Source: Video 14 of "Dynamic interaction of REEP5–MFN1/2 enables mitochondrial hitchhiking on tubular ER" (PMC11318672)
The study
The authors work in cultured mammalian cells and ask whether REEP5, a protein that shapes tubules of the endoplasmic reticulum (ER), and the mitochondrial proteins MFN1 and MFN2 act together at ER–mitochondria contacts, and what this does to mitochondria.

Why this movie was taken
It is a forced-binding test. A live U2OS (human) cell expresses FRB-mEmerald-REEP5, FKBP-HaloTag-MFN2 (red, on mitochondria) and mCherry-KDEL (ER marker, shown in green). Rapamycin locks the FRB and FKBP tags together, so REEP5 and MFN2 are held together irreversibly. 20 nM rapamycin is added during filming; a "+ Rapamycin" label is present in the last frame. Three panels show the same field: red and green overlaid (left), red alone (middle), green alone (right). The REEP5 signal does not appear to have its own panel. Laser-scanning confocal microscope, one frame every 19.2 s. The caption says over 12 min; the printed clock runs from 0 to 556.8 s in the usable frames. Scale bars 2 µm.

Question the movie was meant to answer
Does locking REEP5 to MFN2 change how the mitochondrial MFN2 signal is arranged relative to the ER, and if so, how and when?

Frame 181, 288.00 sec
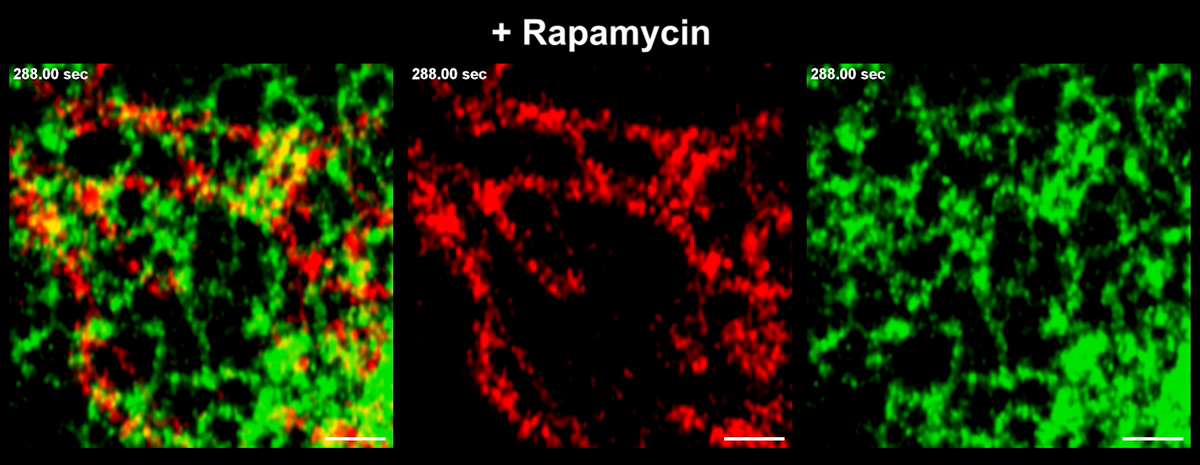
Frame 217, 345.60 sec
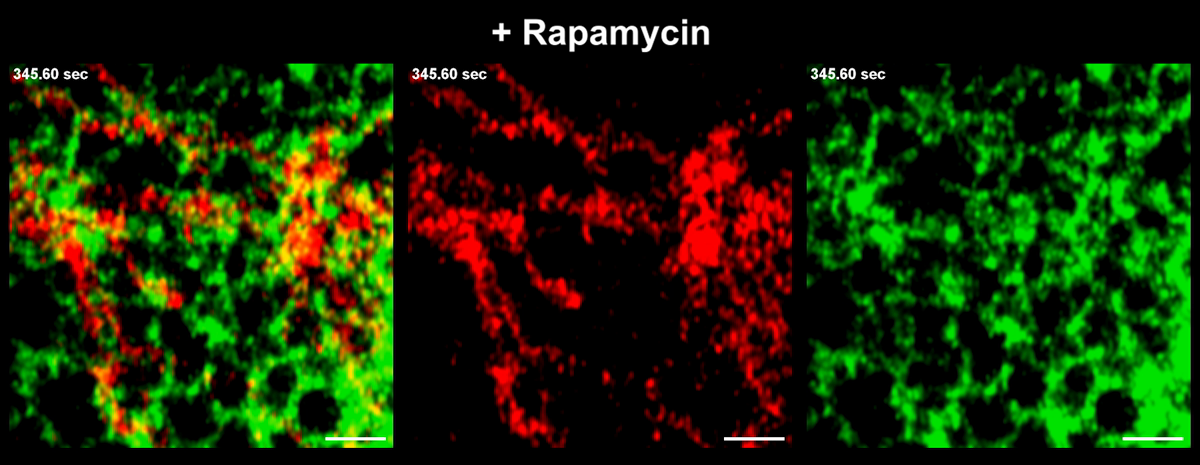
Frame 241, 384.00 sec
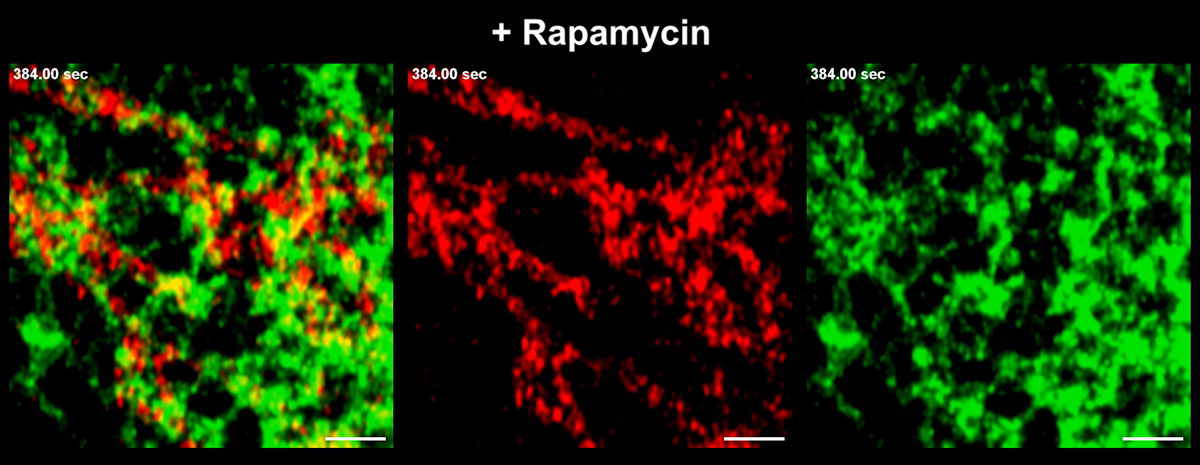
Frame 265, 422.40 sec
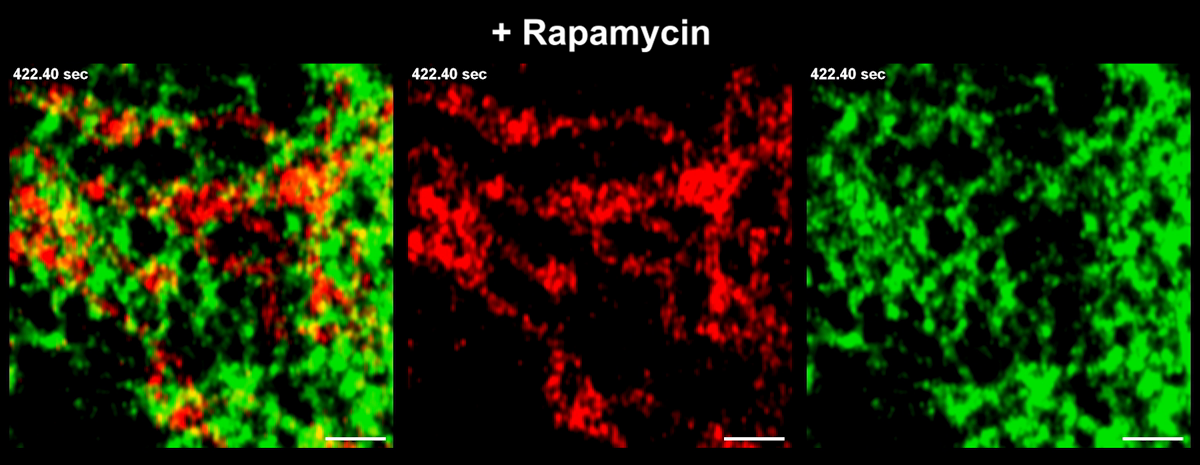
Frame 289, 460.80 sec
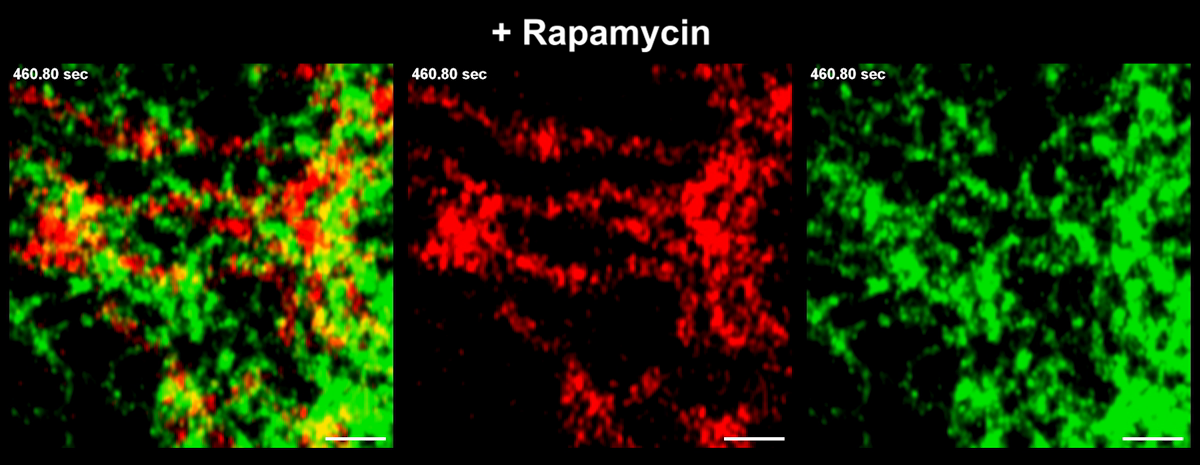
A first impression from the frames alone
A whole mitochondrion sweeps sideways toward the dense ER while the peripheral ER it leaves becomes sparse. Seen: from about 250 to 461 s the lower part of this MFN2-marked tubule swings roughly 4 µm toward the dense ER. Much of the motion is broadside to its long axis, with the upper end near the left junction. The ER in the vacated corner thins to a few single tubules, while ER on the destination side thickens. The left junction and upper limb do not make the same displacement, so uniform stage drift is a poor explanation. Established: motor-driven mitochondrial transport usually runs along the tubule axis from an end or a tip. Inference: lateral sweeping together with the ER suggests the mitochondrion is carried by a moving ER domain, as many distributed REEP5–MFN2 links would do. Cytoplasmic flow, actin-driven retraction or cell-edge contraction would also fit. Linked redistribution of two organelles could be the main effect of the lock, more than a change in pixel overlap.

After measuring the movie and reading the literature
Mitochondrial branch and ER shift inward together
In one filmed cell, a mitochondrial branch swept about 4 µm sideways over about 3.5 minutes while the endoplasmic reticulum it left thinned out, but other parts of the view shifted the same way and no control shows that the forced link caused it.

What cannot be tested comes first: no vehicle or binding-dead cell was filmed this way, and no cell edge, microtubule or bystander marker is shown. The cause of the sweep stays open.

The sweep itself is real, as 1 event in 1 cell. Over thirty time points, an MFN2-marked branch hanging from the left junction swings right. Its lower part travels 4.1 µm between 249.6 and 460.8 s, then stops. By eye the motion is mostly broadside. It is a branch of a network cut by the field, so "whole mitochondrion" goes too far. ER thins in the corner it leaves (40 to 17) and thickens where it goes (35 to 64). But that corner was already sparse at the start (25) and had filled briefly to 52 at 230 s, so part of the thinning is a return.

The sweep is not alone. At the upper right the MFN2 ridge moves about 1-2 µm and the ER about 3 µm the same way; the left junction only fluctuates. So 2 of 3 regions shift toward the cell body, which Fig. S2H places on the right. Dense ER also spreads in at the right edge. Unequal shifts argue against drift alone; a common component is not excluded.

Coupling is mixed. Corner ER falls step by step with the tubule (r=-0.60), but lower-middle ER does not rise with it stepwise (0.11), and remote ER follows the slow trend just as well (0.95). Patch tracking is at its null limit.

Without rapamycin, 1 of 2 Video 7 cells (REEP5, upper band) shows mitochondria and ER shifting inward by several µm; the Sec61β cell does not. The likeness is partial: there the ER recedes earlier and fades. That split could mean ordinary REEP5-MFN2 co-movement, or chance. The single MFN1-locked cell rearranges mitochondria without emptying of ER.

The paper reports microtubule-dependent co-movement and prints this field, but mentions only overlap; Fig. 5I, also a lock experiment, has no ER channel. Lateral mitochondrial motion shared with microtubules, and collective cytoplasmic motion, are published. What remains is an unreported single example, most likely a regional inward shift of both organelles (about 50%), with the lock as cause least supported (about 10%). A whole-cell film with a membrane marker, lysosomes and vehicle would decide.

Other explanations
(1) Ordinary REEP5-MFN2 co-movement or shared microtubule motion, not needing rapamycin, about 20%. For: the paper's nocodazole-sensitive co-movement, including mid-body contacts; V7 REEP5 but not Sec61β shows the shift (1 of 2 cells). Against: the upper-right region moves too; no microtubule marker. 
(2) The rapamycin lock makes the mitochondrion a passenger of a moving ER domain, about 10%. For: starts after the label; the ER lies beside the tubule throughout; corner ER falls stepwise with it (r=-0.60). Against: 0 of 1 MFN1-lock cells shows it; only two pre-label time points; no vehicle; to-and-fro motion earlier. 
(3) Independent movements of ER and mitochondria that merely coincide, about 12%. For: lower-middle step correlation 0.11, patch correlation 0.17 against a shuffled limit of 0.16. Against: corner steps. 
(4) Stage drift or focus change as the main cause, about 8%. Unequal displacements and opposite ER changes in adjacent regions argue against it; a smaller common component is not excluded. Total ER signal rises 60 to 79, so bleaching is not the cause of thinning.

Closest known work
PMC11318672 (source, opened): mitochondria co-move with ER tubules by tip or middle part; same organelles and tether; differs in scale and says nothing of ER thinning. PMC10008531 (opened, keyword passages): mitochondria move laterally with neighbouring microtubules in Xenopus melanocytes; same broadside motion, but as 10-100 s fluctuations and without ER. PMC7759381 (opened, keyword passages): ER, mitochondria and cytoskeleton move together as a deforming gel in frog egg extract; same collective, graded motion, different system. PMC6013701 (abstract only): axial retrograde transport with shortening; differs. PMC2922647 (tried, not available). Left as new: only one unreported example of a sustained 4 µm broadside swing beside thinning ER in one U2OS cell.

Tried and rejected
Patch displacement fields: ER match poor (median 0.55), r=0.17 against shuffled -0.19 to 0.16, no positive control, so inconclusive. Phase correlation for drift: mostly near zero with jumps of up to 1.2 µm; it neither supports nor rules out a rightward drift. Window centroids at upper right are affected by ER entering from the right, so replaced by peak tracks. MFN2 fraction displaced more than 1 µm in 192 s: main 0.09, V13 0.13, V7 REEP5 0.14, V7 Sec61β 0.06; the index largely misses the visible sweep (0.10 at the 230 s start, 0.12 at 0 s), so its null has little weight. Coarse redistribution per 200 s, MFN2: main 0.30, V13 0.41, V7 REEP5 0.37, V7 Sec61β 0.30, V10 0.26 before and 0.31 after, V11 0.23 and 0.17; ER: main 0.20, V13 0.13, V7 0.30 and 0.28. Instruments, bleaching and arrowheads limit these. V7 bands without the shift: REEP5 lower (ER 75% 12.9 to 14.4, then 11.5 µm) and both Sec61β bands.

